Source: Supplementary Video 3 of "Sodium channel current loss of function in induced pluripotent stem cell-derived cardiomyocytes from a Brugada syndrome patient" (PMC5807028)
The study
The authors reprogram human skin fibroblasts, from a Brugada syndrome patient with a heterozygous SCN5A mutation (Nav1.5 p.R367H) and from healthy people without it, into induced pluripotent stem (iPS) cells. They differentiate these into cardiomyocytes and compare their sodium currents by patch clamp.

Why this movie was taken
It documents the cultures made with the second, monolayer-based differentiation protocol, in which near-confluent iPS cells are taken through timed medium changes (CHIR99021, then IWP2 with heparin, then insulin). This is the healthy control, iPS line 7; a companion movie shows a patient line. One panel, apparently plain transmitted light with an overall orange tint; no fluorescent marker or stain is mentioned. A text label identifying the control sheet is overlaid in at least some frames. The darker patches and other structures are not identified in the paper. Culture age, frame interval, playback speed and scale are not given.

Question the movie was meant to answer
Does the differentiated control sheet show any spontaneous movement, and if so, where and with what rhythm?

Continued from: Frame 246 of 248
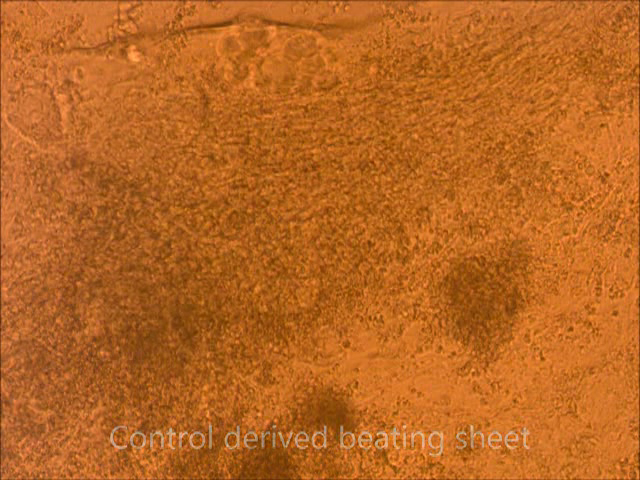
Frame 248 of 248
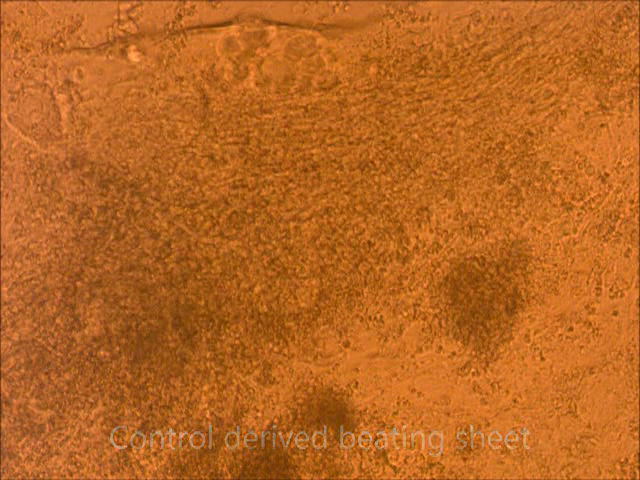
The control sheet does not visibly change over these last frames and ends in diastole. The cells of the thick granular area, the aligned cells below the fold and the large mound lie at their resting positions, as they did between earlier beats. Cytosolic calcium is probably low, with few cross-bridges pulling, while pacemaker currents bring the membrane back toward threshold.

Earlier rests lasted up to about ten frames, so so short a pause is expected between beats and is not a sign that the sheet has stopped. After twelve contractions the tissue has essentially the geometry it began with, which argues against contracture or detachment.

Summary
The control iPS cells, taken through Wnt activation and then Wnt inhibition, have formed a spontaneously beating tissue. A thick granular area shortens and drags the aligned cells below the fold, the compact mounds, the thin layer and blister-like compartments. The movie contains twelve contractions, first seen at frames 5, 27, 43, 65, 90, 112, 127, 151, 173, 194, 210 and 231. In each, cells on opposite sides of the thick area come about 1–2% closer, then return to rest. The tissue is displaced for a little under half of the time.

Shortening is often complete within one camera picture, while relaxation is spread over two or more. That fits calcium release from the sarcoplasmic reticulum followed by slower reuptake and elastic recoil. The repeated switches between granular and streaked texture (for example at frames 17, 90, 133, 183 and 215) coincide with these movements. Full return to rest, and full-sized beats early and late, argue against contracture, detachment or fatigue. Calcium and voltage are not imaged.

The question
Yes, the control sheet moves spontaneously. Nearly the whole field takes part: the tissue converges on the thick granular area, the middle of the fold moves least, and the thin layer is partly stretched. Frames 26, 27 and 38 show rest, full contraction and rest again.

The beats recur about every 20–21 frames. Each picture is held for about five frames, so a single interval (15–25 frames between onsets) is coarse; the beat centres stay within about 2.5 frames of an even spacing, so I find no irregularity beyond that limit. If the movie plays in real time at 25–30 frames per second, the rate would be roughly 70–90 beats per minute, but the time scale is not given. A much faster rhythm sampled too sparsely would look the same, though the rate needed would be implausibly high.

In the rises caught partway (frames 43, 65, 127, 151, 210 and 231), the large mound and nearby thin layer lead and the aligned cells lag. This may hint at the direction of activation, but it does not identify a pacemaker. Nor does beating measure sodium current: iPS-derived sheets without Nav1.5 beat at a similar rate to controls (PMC8387439).

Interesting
1. The lead of the mound's side over the aligned band recurs, by about a tenth of a cycle. It could be conduction through gap junctions, regional calcium kinetics, or compliant tissue yielding before stiff muscle. I am fairly confident of the lag, not of its cause: in other sheets contraction did not follow the order of excitation (PMC7511828). Simultaneous voltage and motion mapping, then pacing from the aligned side, would test it.

2. Dense muscle keeps up to about a third of its displacement after the mound has nearly relaxed (frames 117, 138). Slow calcium clearance in thick tissue, or later activation, could explain this. Calcium imaging with partial SERCA inhibition would separate them.

3. The thin layer and blister-like compartments move much less than the muscle. They may be non-muscle cells dragged passively, or weakly contracting muscle. Their movement is clear; their identity is a guess. Troponin T and stromal or epithelial markers, combined with local laser cutting, would tell these apart.

